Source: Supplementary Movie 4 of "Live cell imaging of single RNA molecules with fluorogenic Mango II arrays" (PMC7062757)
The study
The authors build an array of Mango II RNA aptamers, which make the dye TO1-Biotin (TO1-B) fluoresce when it binds, and test it as a tag for imaging RNA in live and fixed cells, next to the established MS2 stem-loop tag.

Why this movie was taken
It belongs to the tests of an RNA carrying both tags side by side (M2/MS2-SLx24), expressed from a doxycycline-inducible promoter in live Cos-7 cells. Green is TO1-B (200 nM in the medium), reporting the Mango array; red is NLS-tdMCP-mCherry, a coat protein that binds the MS2 loops. Its nuclear localisation signal directs it to the nucleus, and it is fluorescent whether or not it is bound to RNA. Three stacked panels show the same field: TO1-B (top), mCherry (middle), merge (bottom). Widefield imaging, 226 ms per frame, the two colours taken one after the other; printed clock in min:sec, 00:00 to 00:44. Scale bar 10 µm.

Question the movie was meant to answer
What does each channel show in these cells, how do the signals in the two channels compare, and how do they behave over time?

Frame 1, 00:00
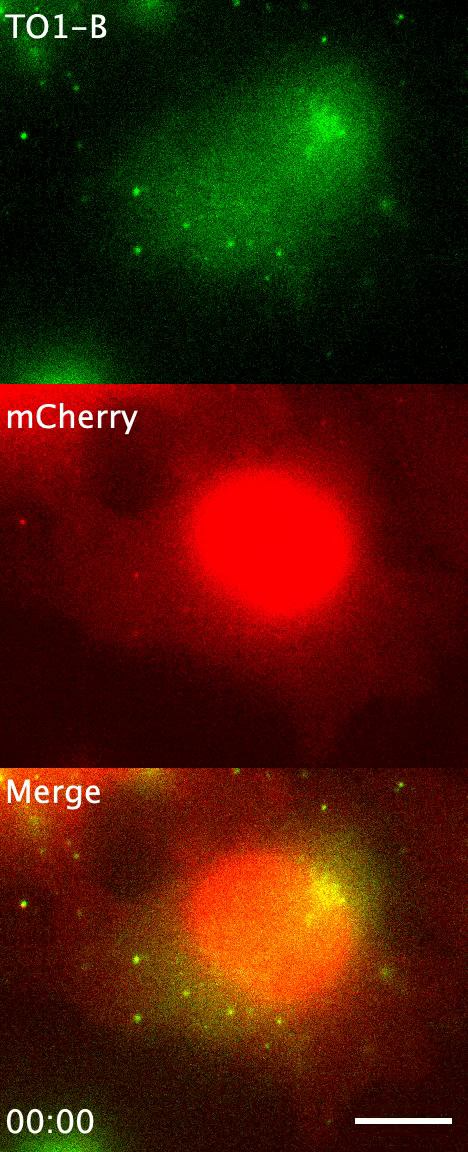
The system is a Cos-7 cell making a doxycycline-induced RNA that carries two tags side by side. Its Mango II aptamers fold into pockets that hold TO1-B and make this otherwise dim dye fluoresce, while its MS2 stem-loops bind tdMCP-mCherry. The NLS returns free coat protein to the nucleus, so little remains in the cytoplasm except what RNA carries out or what has not been imported. A spot holding both signals at one place, and moving as one, would therefore be good evidence for a tagged RNA particle.

At the start, the coat protein fills the nucleus so intensely that any RNA-bound spots there would be hidden; the cytoplasm holds only a weak haze. TO1-B instead shows discrete puncta around the nucleus and toward the cell periphery, probably single RNAs or small groups. Those left of the nucleus have the plainest mCherry partners, but nearly all the sharp puncta outside the nucleus sit on a small local mCherry peak, so both tags seem to be occupied on most of these particles. The coat-protein peaks are weak against the haze and easy to miss by eye.

TO1-B also gives a diffuse glow over the thick cell centre and an irregular bright patch that straddles the nuclear outline, about half inside it in projection. The patch could be perinuclear RNA, dye held in membranes or, less easily given its spread past the edge, a transcription site; saturated mCherry cannot decide. One frame says nothing yet about mobility.

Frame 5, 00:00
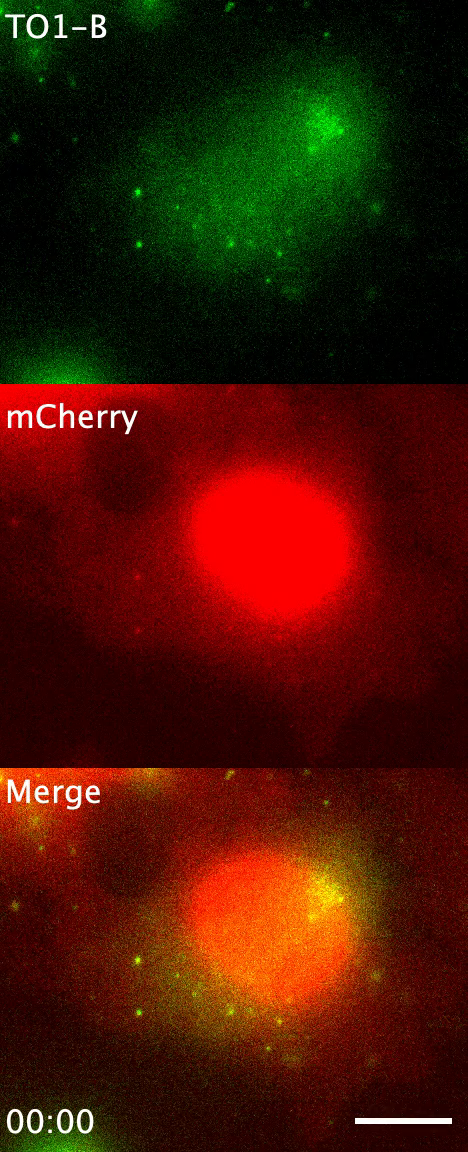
Tagged RNA particles are already showing different mobilities within about a second, and both tags travel together. The outermost particle to the left of the nucleus drifts outward by just under 1 µm, and its faint mCherry partner shifts with it. This co-movement strengthens the case that TO1-B and coat protein sit on the same RNA rather than overlapping by chance. Of the two particles nearer the nucleus, the lower shifts by about half a micron while the upper barely moves; both keep weak mCherry partners.

Several puncta below the nucleus also hold position over weak mCherry peaks, so these RNAs may be tethered to cytoskeleton, membranes or polysomes. The moving ones could be diffusing or briefly transported; the interval is too short to tell.

The outermost particle dims, and one right of the nucleus sharpens briefly and then blurs, probably by moving through the focal plane rather than by losing dye. The perinuclear TO1-B patch keeps its shape and place, unlike freely diffusing RNA, while nuclear mCherry is unchanged.

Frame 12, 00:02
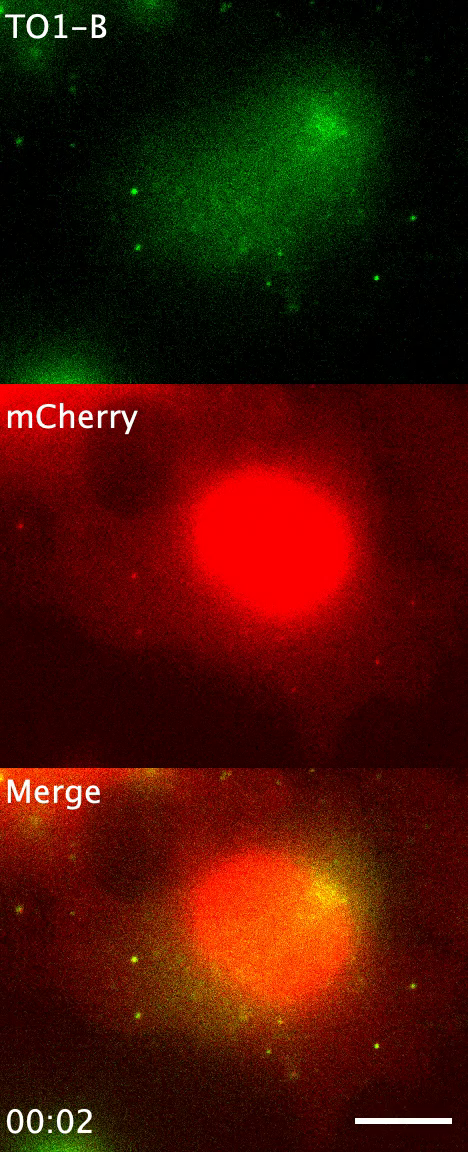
Tagged RNAs are moving in depth as well as sideways, so a spot appearing here does not mean new RNA. The particle below and right of the nucleus begins as a faint blur, sharpens, blurs, then becomes a bright punctum that shifts slightly; another below the nucleus comes into focus only briefly. Both fit passage through the focal plane better than dye binding or release. The new bright punctum, and another farther right, have weak mCherry partners, which extends double labelling to this side of the cell.

The outermost left particle moves back toward the nucleus by about half a micron, so its earlier outward drift was not sustained transport. The upper inner particle, almost still before, shifts outward by a similar distance with its mCherry partner. This looks like confined or slow diffusion, though few positions are available.

One perinuclear punctum fades, by defocus or bleaching. The diffuse TO1-B glow also weakens, suggesting some bleaching, while saturated nuclear mCherry could hide a comparable loss.

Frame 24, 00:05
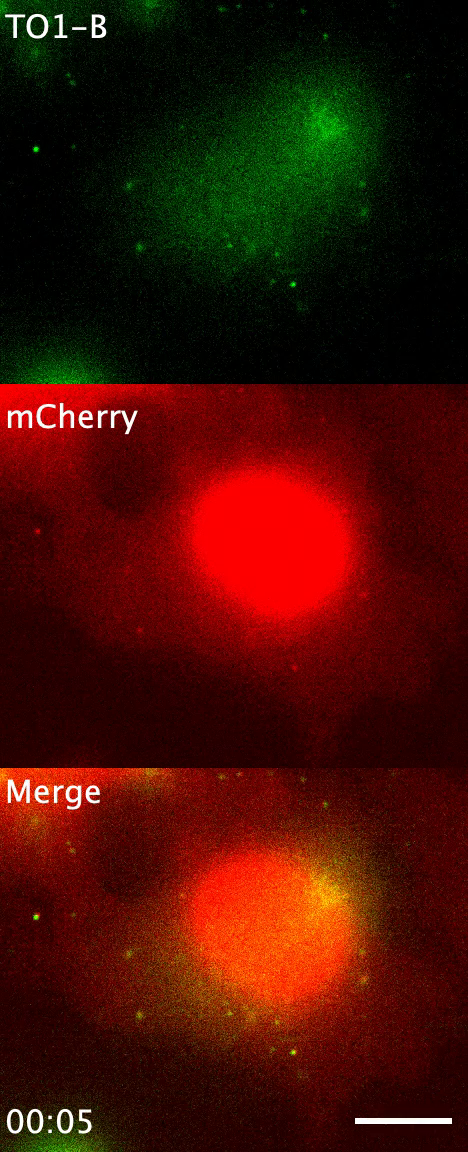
The tagged RNAs do not share one mobility: some range over microns while others hold nearly still. The outermost left particle moves almost 2 µm toward the nucleus, mostly in the first half of the interval, then stalls. Its mCherry partner follows, so both tags stay on one RNA over this longer path. This weakens my earlier confinement reading for this particle. A short motor-driven run would fit, but so would cytoplasmic mRNA diffusion, and one run cannot separate them.

The lower inner particle barely shifts, consistent with tethering, while its upper neighbour dims, blurs and drifts slightly outward. Two particles sharpen below the nucleus; the lower soon blurs again, whereas the upper stays bright and keeps an mCherry partner. The bright particles right of the nucleus fade from view and others appear beside the nuclear edge, probably focal-plane exchange rather than RNA loss or synthesis.

The perinuclear TO1-B patch stays put, and nuclear mCherry remains saturated.

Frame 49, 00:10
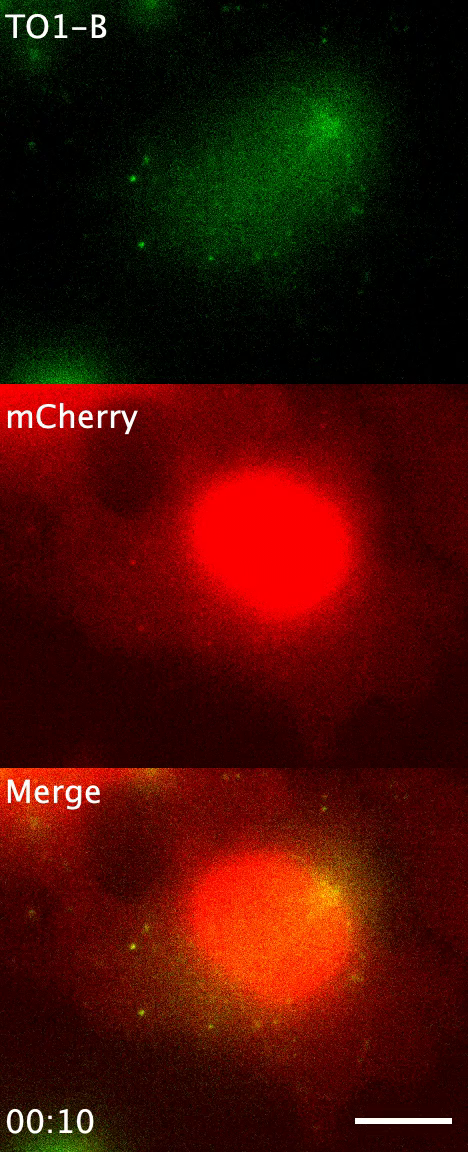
The tagged RNAs mostly hold their neighbourhoods over these five seconds, so mobility differs both between particles and over time in the same particle. The lower inner particle left of the nucleus jitters by only about 0.3 µm, which strengthens the case for tethering, perhaps to polysomes or the cytoskeleton. Its upper neighbour sharpens and wanders within about 1 µm, and both keep faint mCherry partners.

The outermost particle, after its almost 2 µm inward run, swings about 1.5 µm sideways and back over roughly four seconds, its mCherry partner with it, and ends close to where it began before dimming. A reversal like this fits constrained diffusion better than a motor run; back-and-forth transport remains possible, but sustained transport toward the nucleus now looks unlikely.

The bright double-labelled particle below the nucleus blurs, returns to focus, then disappears, and a fainter punctum appears beside the upper inner particle. Movement through the focal plane explains both most simply.

The perinuclear TO1-B patch remains fixed but dims with the diffuse glow, supporting gradual bleaching, though a small focus change could contribute. Saturated nuclear mCherry is uninformative here.

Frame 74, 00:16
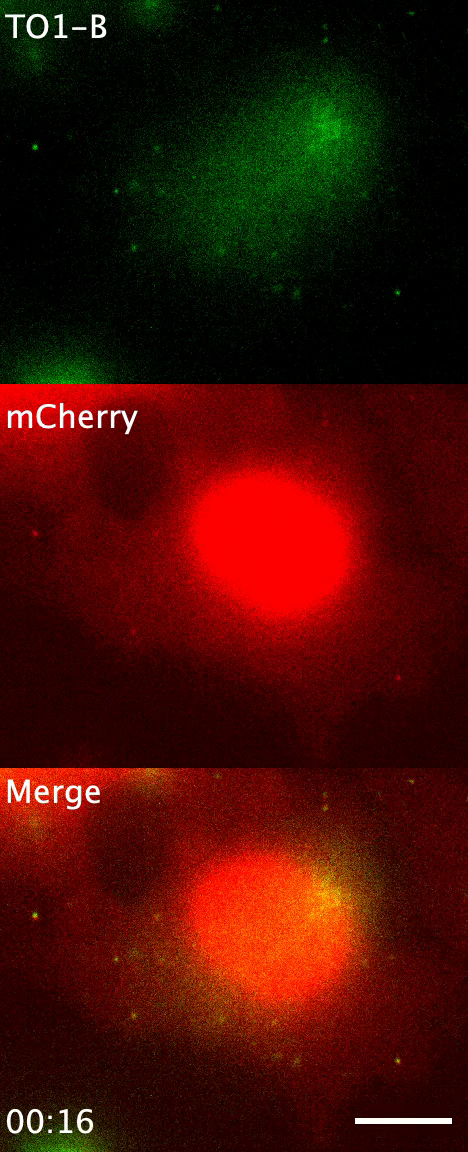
A tagged RNA is making a longer outward excursion than any followed so far. The bright particle below and right of the nucleus comes into focus about a second in and ends roughly 3 µm farther toward the periphery. It advances, nearly stalls, then advances again, with its mCherry partner shifting alongside. Such steps could be short motor-driven runs separated by pauses, but diffusion with a chance outward bias remains possible.

The lower inner particle blurs, then reappears about 0.8 µm outward with a weak mCherry partner and again stays close to one spot. This weakens my case for firm tethering; temporary attachment or a small confining compartment fits better.

At the far left, a particle sharpens almost in place and shows a clear mCherry partner, perhaps because the thin cytoplasm there carries less coat-protein haze. The upper inner particle blurs, and one below the nucleus is sharp only briefly, again fitting movement through focus. The perinuclear TO1-B patch stays fixed.

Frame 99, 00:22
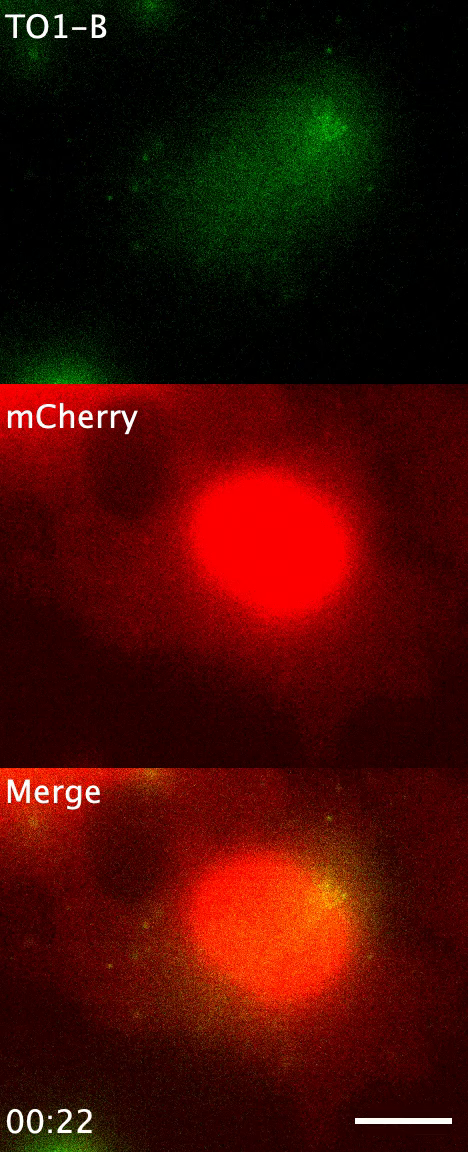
Tagged RNAs keep leaving and entering the focal plane, and fewer are sharp at the end. The far-left particle vanishes within about a second, and the one that made the long outward excursion disappears soon after, shifting about 1 µm farther out as it dims. Their mCherry partners are lost too. Because TO1-B and coat protein label the RNA independently, joint loss fits the particle leaving focus or the area better than dye release or bleaching. In the last second a double-labelled particle sharpens again at the far left, within about 1 µm of the lost one; it may be the same RNA returning to focus.

The remaining RNAs again differ in mobility. The particle at the lower left of the nucleus stays within roughly 0.5 µm before blurring, while one above it first hovers, then drifts about 1 µm outward and stalls. A third, nearer the nucleus, holds almost still for several seconds, consistent with temporary tethering or confinement. Another appears at the right periphery for a few seconds; I cannot link it to the lost particle.

Most puncta that are sharp still sit on a local mCherry peak, though these are faint over the haze, so a partner missed by eye does not mean empty MS2 loops. The perinuclear TO1-B patch stays fixed.

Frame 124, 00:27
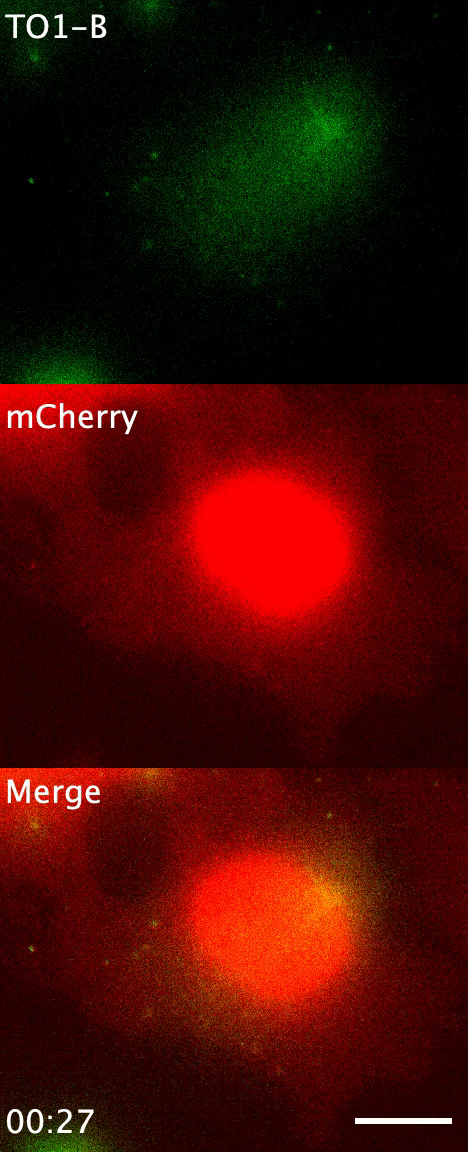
Tagged RNAs pass through focus below the nucleus while others stay near one site, so confinement and freer movement coexist in this cytoplasm. A bright, elongated particle comes into focus there within about a second and soon resolves into two puncta, each with its own mCherry peak. Less than a second later they lie roughly 2 µm apart. They were probably two RNAs lying close together that parted, though a second RNA entering focus beside the first would look much the same. The outer one fades within about two seconds, but the inner stays within about 1 µm, with repeated blurring, until the end of the interval, so one of the pair moved off while its neighbour was held.

The left particle that drifted outward and stalled in the last interval now stays within about 0.4 µm for five seconds, as if newly tethered or confined. The far-left particle ranges over about 1.5 µm and keeps an mCherry partner in the thin cytoplasm for most of the interval. Nearer the nucleus, a punctum ends about 1 µm farther in, if it is the same RNA. Another at the right periphery is visible only briefly, with a faint partner.

The perinuclear TO1-B patch stays fixed but looks softer.

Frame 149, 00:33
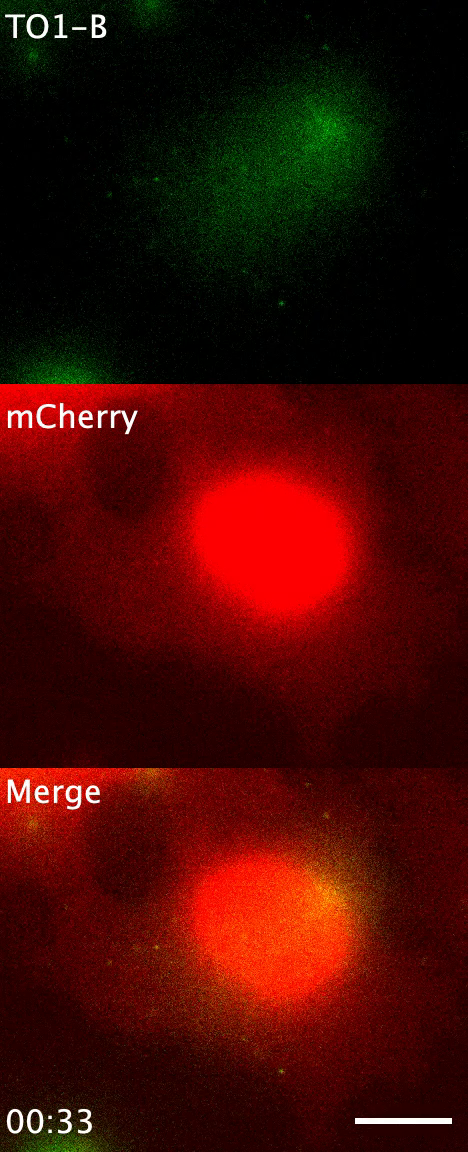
Some tagged RNAs hold one site throughout this interval, so confinement in this cytoplasm can last more than five seconds. A faint particle just below the nucleus stays within about 0.7 µm, much less travel than the longest excursions seen earlier. A second, farther out, blurs and fades, then ends sharp close to its starting position, as expected if one confined RNA moved mainly in depth; replacement by another is possible. Polysome or cytoskeletal attachment could hold such RNAs, but neither is labelled here.

The far-left particle stays sharp for about two seconds; a punctum then shows briefly about 1 µm away before the site goes dark. Left of the nucleus, a bright double-labelled particle keeps within about 0.5 µm for the last three seconds or so while it brightens and blurs. Near the end a second punctum, also on an mCherry peak, appears about 2 µm farther in while the first is still visible, so these are two RNAs rather than one moving inward.

The mCherry partners are faint but not gone: most sharp puncta still sit on a local coat-protein peak, so the two tags remain together on the particles. The perinuclear patch stays fixed while it and the diffuse glow dim further, consistent with bleaching.

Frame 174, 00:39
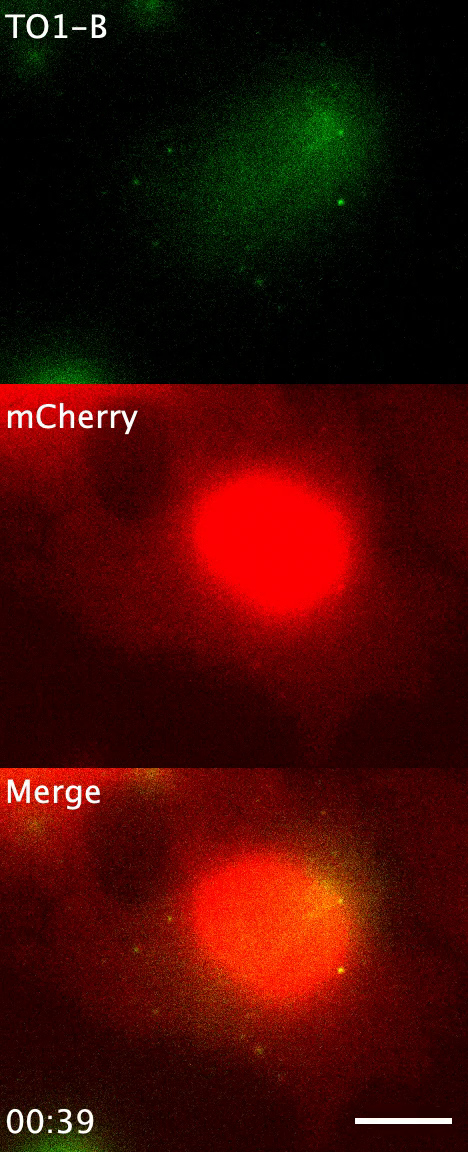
Confined behaviour now dominates among the tagged RNAs in focus. Left of the nucleus, one stays within about 0.5 µm for five seconds while flickering in brightness, as expected if it moves mainly in depth. Its fainter inner neighbour holds its own site for about a second and is then lost.

Another RNA appears closer to the nucleus and ranges over about 1.5 µm. It carries an mCherry partner in most frames, at times slightly displaced, as sequential imaging of a moving particle would produce.

Two puncta sharpen at the right nuclear edge, one within the perinuclear TO1-B patch, and hold almost still for two to three seconds. At the lower one an mCherry peak rises as the TO1-B spot arrives, so it is probably a tagged RNA; under the patch, saturated coat protein hides any partner. They could be tethered at the nuclear envelope or adjacent ER, but widefield cannot say whether they lie inside, above or beside the nucleus.

Below the nucleus, the outer RNA keeps its site for about four seconds, then fades. Another, with a faint mCherry partner, sharpens about 3 µm away just before that loss, while both are visible, so it is a separate RNA.

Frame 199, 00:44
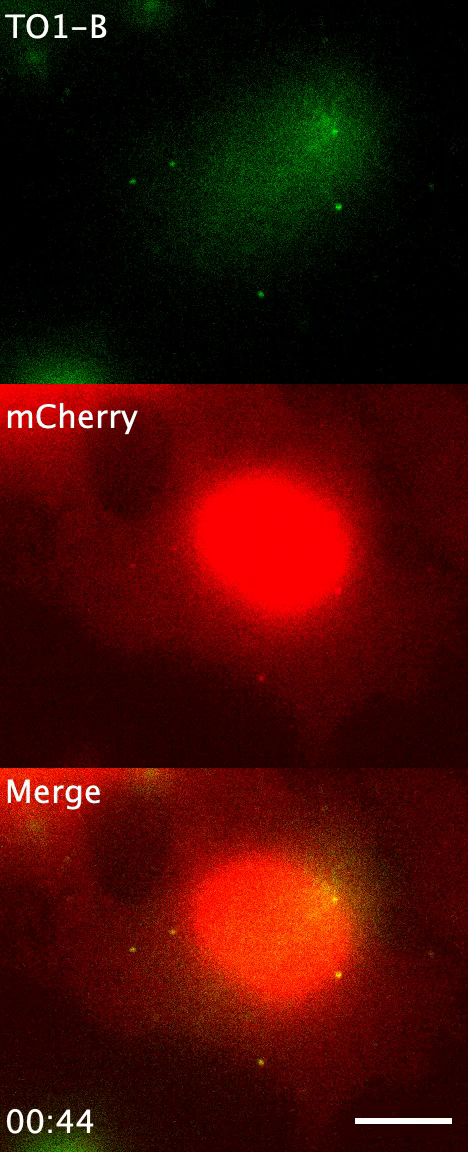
Tagged RNAs switch between holding a site and brief excursions. The outer particle left of the nucleus stays within about 0.5 µm throughout, blurring once early, as expected for tethering or a small confining space. Its inner neighbour first shifts just under 1 µm, then covers nearly 2 µm in the last second, roughly parallel to the nuclear edge, with its mCherry partner making the same move. Diffusion after release or a short motor-driven step could both do this.

The lower particle at the right nuclear edge keeps its site and its faint mCherry partner, which supports a tagged RNA held at or near the envelope; depth remains unresolved. The punctum within the TO1-B patch also hardly moves.

Below the nucleus, an RNA comes back into focus and ends about 1 µm farther out, with a clear mCherry partner. Both left particles also end with faint partners. The coat protein is therefore still on these RNAs after more than 40 seconds of imaging, and its peaks are plainest where particles are sharp. TO1-B still resolves the particles more readily against its lower background.

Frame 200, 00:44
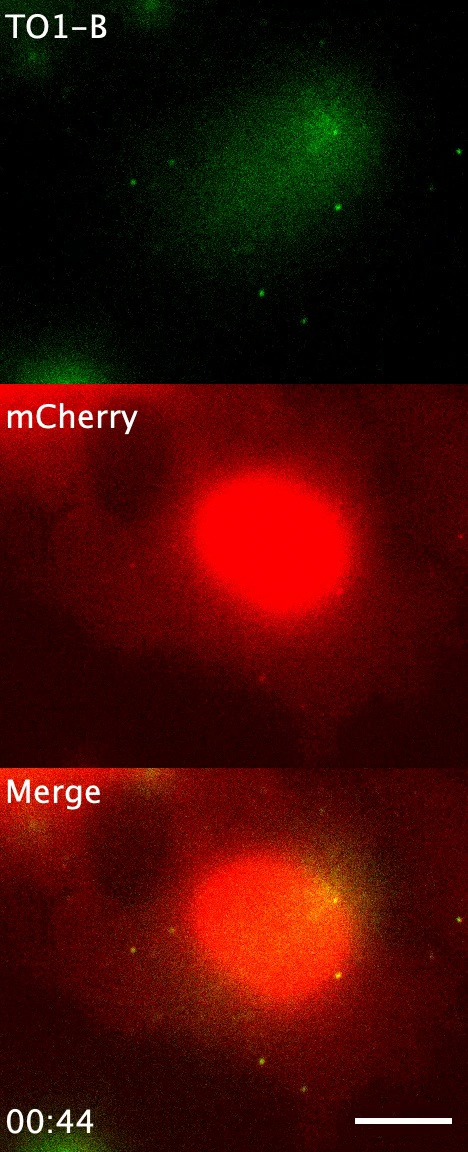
Most tagged RNAs keep their sites over this last fraction of a second, while two more come into focus. The outer left particle, the one at the right nuclear edge and the bright one below the nucleus shift by no more than about 0.1 µm, consistent with tethering or tight confinement, though the interval is very short. The inner left particle stops after its nearly 2 µm move and dims in place, so that move was a brief excursion; it is probably now leaving focus.

New puncta appear at the far right periphery, with a clear mCherry partner, and about 5 µm from the particle below the nucleus, with a weaker and slightly displaced one. Entry from another depth explains both better than new RNA, since transcription and export take far longer and both already carry the two tags.

The right-edge particle keeps its mCherry partner, which supports its being a tagged RNA. Saturated coat protein still hides any RNA-bound spots in the nucleus, so the fixed TO1-B patch remains unidentified.

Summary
This Cos-7 cell makes an RNA with two tags: Mango II aptamers that light up TO1-B, and MS2 loops that bind tdMCP-mCherry. The NLS concentrates coat protein in the nucleus, which stays saturated throughout, leaving a weak cytoplasmic haze. TO1-B shows discrete cytoplasmic puncta from 00:00, most of them on a faint local mCherry peak. Between 00:02 and 00:05 one double-labelled particle moved almost 2 µm toward the nucleus, and between 00:10 and 00:16 another moved about 3 µm outward, its mCherry partner shifting with it. Other particles stayed within about 0.5 µm for seconds, most clearly from 00:33 to 00:44, and one above the nucleus stayed within about 2 µm for the whole movie. Particles repeatedly blurred, vanished and appeared, probably by moving through focus. Few were bright around 00:18 to 00:33, but several were again at 00:44, most with mCherry partners. Their return argues against progressive RNA loss. A TO1-B patch straddling the nuclear outline stayed fixed and dimmed by about half, as did the diffuse glow, consistent with bleaching.

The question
The movie answers it largely for the cytoplasm. Both tags mark the same particles: about four in five sharp TO1-B puncta outside the nucleus sit on a local mCherry peak, against fewer than one in ten at neighbouring positions, and this holds from 00:00 to 00:44. Partners also move together, as at 00:02–00:05, 00:10–00:16 and in the last second, which chance overlap would not explain. TO1-B shows the particles with much better contrast; mCherry peaks are weak over the haze, so a punctum that looks unpaired need not lack coat protein. Over time, particles range from nearly still to micron-scale movers. Unanswered are nuclear RNA, hidden by saturated mCherry; MS2-bound RNA without Mango signal; and single-RNA identity. Specificity is not tested here, but the study's control RNA without Mango shows a diffuse TO1-B glow and a few stationary bright objects, with no comparable population of moving puncta.

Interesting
1. The diffuse TO1-B glow is probably partly independent of tagged RNA. A neighbouring cell at the lower left glows with TO1-B but has little mCherry, and the control without Mango also glows. Display scaling differs, so the share cannot be measured here. Cells without doxycycline, plus organelle markers, would test both the glow and the nuclear-edge patch.

2. Bleached dye on Mango does not seem to be replaced fully from the medium. The particle above the nucleus, followed for all 44 s, lost about two thirds of its best TO1-B signal while its mCherry fell by only about a third, so focus alone does not explain the dimming. Particles still bright at 00:44 had come into focus late and may have been less exposed. Confidence is moderate, from one long track. Mango arrays illuminated in pulses last far longer than under constant light in fixed cells (PMC5811451), so varying the dark interval would measure dye recovery.

3. Some RNAs seem to alternate between confinement and excursions of 1–3 µm. Diffusion could be enough: the faster state of β-actin mRNA in fibroblasts has a coefficient near 0.4 µm²/s, which allows about 1.6 µm in 1.6 s and 2.8 µm in 5 s, and ribosome-bound mRNAs there are slower and more confined (PMC4764586). Confidence is moderate for mixed mobility, low for mechanism. Fast three-dimensional tracking with puromycin, nocodazole or actin disruption would separate translation, motor transport and diffusion.

